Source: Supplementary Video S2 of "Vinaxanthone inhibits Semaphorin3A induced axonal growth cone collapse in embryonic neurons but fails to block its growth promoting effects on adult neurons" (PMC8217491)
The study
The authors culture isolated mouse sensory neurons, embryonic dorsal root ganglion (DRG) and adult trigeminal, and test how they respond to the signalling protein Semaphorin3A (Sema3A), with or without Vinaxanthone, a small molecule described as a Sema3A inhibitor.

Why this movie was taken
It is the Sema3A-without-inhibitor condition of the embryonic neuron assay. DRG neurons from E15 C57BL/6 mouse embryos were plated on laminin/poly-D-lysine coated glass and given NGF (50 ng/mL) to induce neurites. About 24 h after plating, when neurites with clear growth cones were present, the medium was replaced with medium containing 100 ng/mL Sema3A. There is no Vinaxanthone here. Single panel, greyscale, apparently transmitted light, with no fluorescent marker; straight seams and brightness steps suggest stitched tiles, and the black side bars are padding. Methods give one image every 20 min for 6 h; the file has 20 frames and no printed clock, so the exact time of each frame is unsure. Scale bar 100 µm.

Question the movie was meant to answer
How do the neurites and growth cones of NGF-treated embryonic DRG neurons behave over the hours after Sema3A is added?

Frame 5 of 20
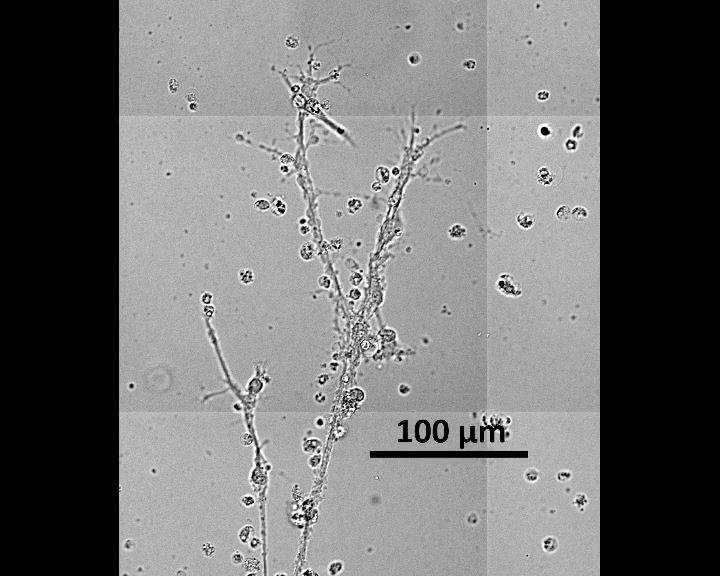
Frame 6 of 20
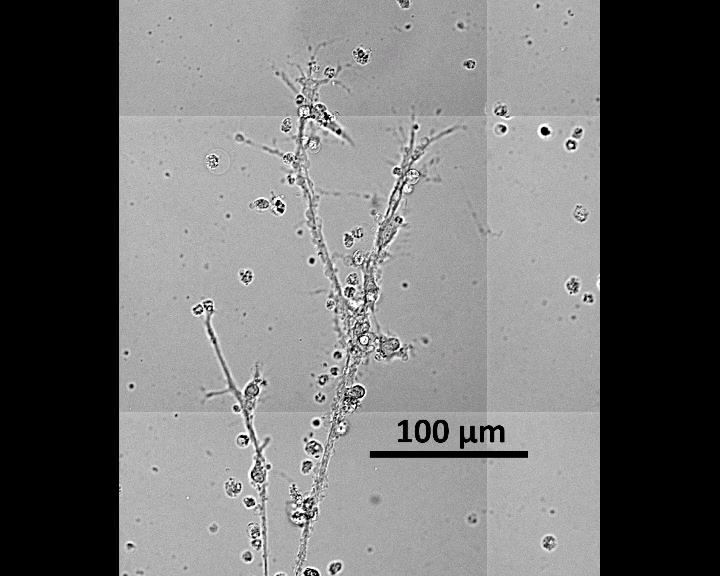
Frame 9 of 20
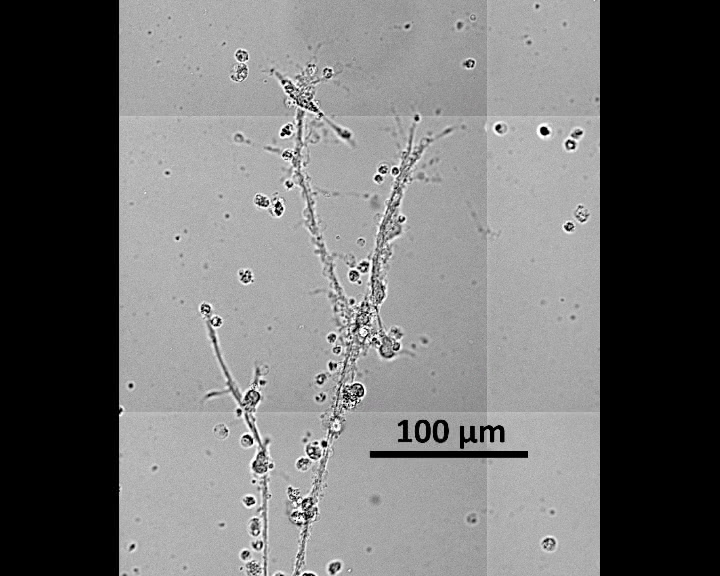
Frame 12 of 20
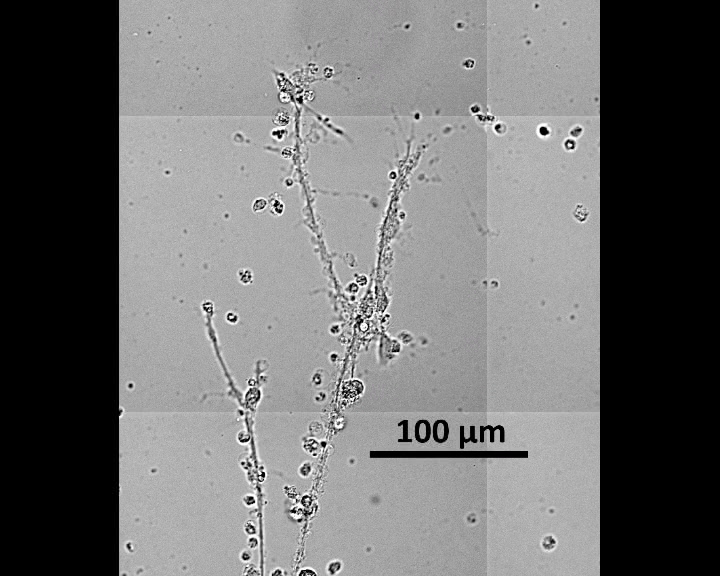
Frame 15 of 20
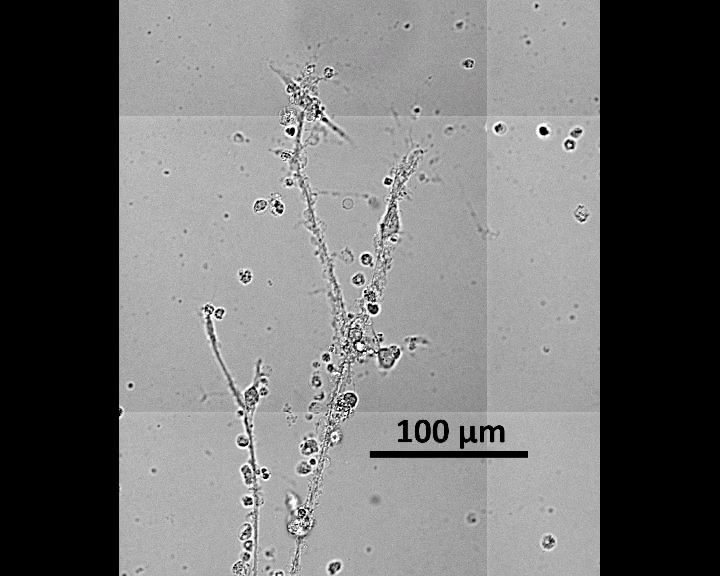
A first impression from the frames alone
A glass-anchored cell divides the arm, and the stretch-bearing side fragments first. The spindle-shaped cell keeps nearly the same position on the glass from frame 5 to frame 20, within a few micrometres, while the fork moves distally and then about 20 µm proximally. Almost all the length change therefore falls on the segment between this cell and the fork. That segment loses its continuous core first (frames 14-15), while the cell and some core beyond it stay distinct for longer. Inference: the attached cell may act as a mechanical clamp, so that breakdown follows local strain, or it may protect the axon locally. This would add a mechanical step between Sema3A signalling and axon loss. Chance placement of the cell at the border is an alternative, as is degeneration that simply spreads from the fork.

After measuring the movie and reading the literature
One fibre arm cannot show a cell clamp
In one nerve-fibre arm exposed to Sema3A, the part between a nearly still attached cell and the fork lengthens and loses its dark continuous line, but a second attached cell rounds up at the same moment and other stretches of fibre also break down, so the movie does not show that anchoring or stretch decides where the fibre breaks.

The claim needs three tests: labels to show which dark line is axon, many arms with attached cells, and removal of the cell or of tension. None can be run on this movie. Everything below is one arm in one movie (1 of 1).

What is seen: stage drift is negligible. The mid-arm cell stays within about 6 µm over frames 5-20, while its distance to the fork goes from 74 µm (frame 7) to 69 (12) to 89 (20). The dark continuous line in that segment is lost sharply at frame 14->15 by three measures. By eye this precedes line loss in the other arm near the fork, the trunk and the part just beyond the cell. To that extent the first reader was right.

Two parts need correction. The distal side also changes length: a vacuole moves about 18 µm toward the cell. And 'first' depends on the measure: the far tip is granular earlier by eye and coherence, but its darkest path fades only gradually.

A second bipolar cell was missed. It sits on the proximal segment until frame 14, the dark line runs into it, and at frame 15 it is replaced by a clump and a dark ball. I infer that the line may largely have been this cell's process. In frames 19-20 the surviving smooth cell lies beside granular axon material, and in S1 cells change the local darkness of a healthy neurite.

My own check weakens that reading. The other arm near the fork loses its line at about frames 16-18 with no cell seen rounding, and the trunk line is mostly lost by frame 18. Only 1 of 3 sites shows clear coincidence with cell loss, so I lower this explanation to about 45%, with general asynchronous fragmentation at about 33%.

The clamp stays at about 9%. For it, the segment is longer at failure than at frame 5 (cell to trunk 118 against 110 µm). Against it, cell-to-fork was only 81 µm against 74-75 earlier, most stretch followed, and the marked arm never exceeded its frame 1 length.

The Vinaxanthone movies show no fragmentation, so 0 of 2 can test it. The paper's Figure 1 and text report collapse and regression only. The nearest opened paper shows Schwann cells delaying DRG axon fragmentation after axotomy; collapse before fragmentation is known after trophic withdrawal. I label the result already known because its best-supported content is ordinary degeneration with loss of an attached cell; the clamp was not found in print and is not shown here.

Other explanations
1. Asynchronous axon fragmentation across the bundle, possibly spreading from the fork, cell loss coincidental. FOR: other arm and trunk also lose their lines within about 4 frames; fork region granular early. AGAINST: exact coincidence with cell loss at frame 15; tip also granular early. About 33%.
2. Mechanical clamp. FOR: nearly still cell; lengthening proximal and shortening distal side; the proximal line is lost before the line just beyond the cell; cell-to-trunk distance rises from 110 µm (frame 5) to 118 (15) and 130 (19), so the segment is longer than at frame 5 when it fails. AGAINST: only 81 µm against 74-75 µm (frames 7, 8, 14) at loss, most stretch later; distal-vacuole-to-trunk distance never exceeds frame 1 (161.5; 145.7 at frame 15); the tip, on the shortening side, is granular early. About 9%.
3. Local protection by the mid-arm cell. FOR: line around the cell lasts longest; Schwann cells can delay fragmentation. AGAINST: granular axon directly beside the cell, frames 19-20. About 8%.
4. Proximal cell's process held the arm short and its loss released it. FOR: cell-to-fork rises 5.7 µm at frame 14->15. AGAINST: trunk marker moves back from frame 12->13. About 5%.
5. Drift, focus or stitching: not the main cause, debris is stationary.

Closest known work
Nearest opened: PMC10546878, Schwann cells in mouse DRG co-cultures delay axon fragmentation after axotomy, then break up and clear axons. Same: cells attached to degenerating DRG axons. Different: axotomy, labelled cells, no strain, no Sema3A.
PMC5812996 (opened): DRG trophic withdrawal gives early growth cone collapse and later fragmentation. Same sequence; different trigger, no attached-cell test.
PMC7815929 (opened): retraction of cut cortical axons is briefly arrested at NCAM adhesion patches. Same: local anchoring; different: molecular patches, no breakage order.
PMC6399429 (opened): membrane spheroids and calcium rise in NGF-deprived DRG axons.
PMC6811664, PMC10090399: seen in search only, imposed stretch injury.
Left as new: only the single-arm description of a nearly still cell between a lengthening and a shortening segment; no mechanism.

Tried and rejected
Step-displacement windows matched well distally but were weak (often below 0.5) on the proximal segment in frames 13-16, so no strain map is claimed. Backward cell tracking before frame 5 was ambiguous. Coherence cannot tell axon from cell process. The longest-dark-run measure did not order tip and proximal side. The darkest-path measure, added on checking, shows the proximal drop and reads near zero on glass, but shows only gradual fading at the tip, against an early abrupt tip failure. Its values for the other arm at y 160-220 are near glass while the arm is visibly present, so that fixed window probably missed it; other-arm values are not used, including the fall at y 265-300, and the other arm is judged by eye. The lower cell's match at frame 14 was poor (0.23), so it was followed by eye. My first version ('not real', 75%) was too strong and is withdrawn.

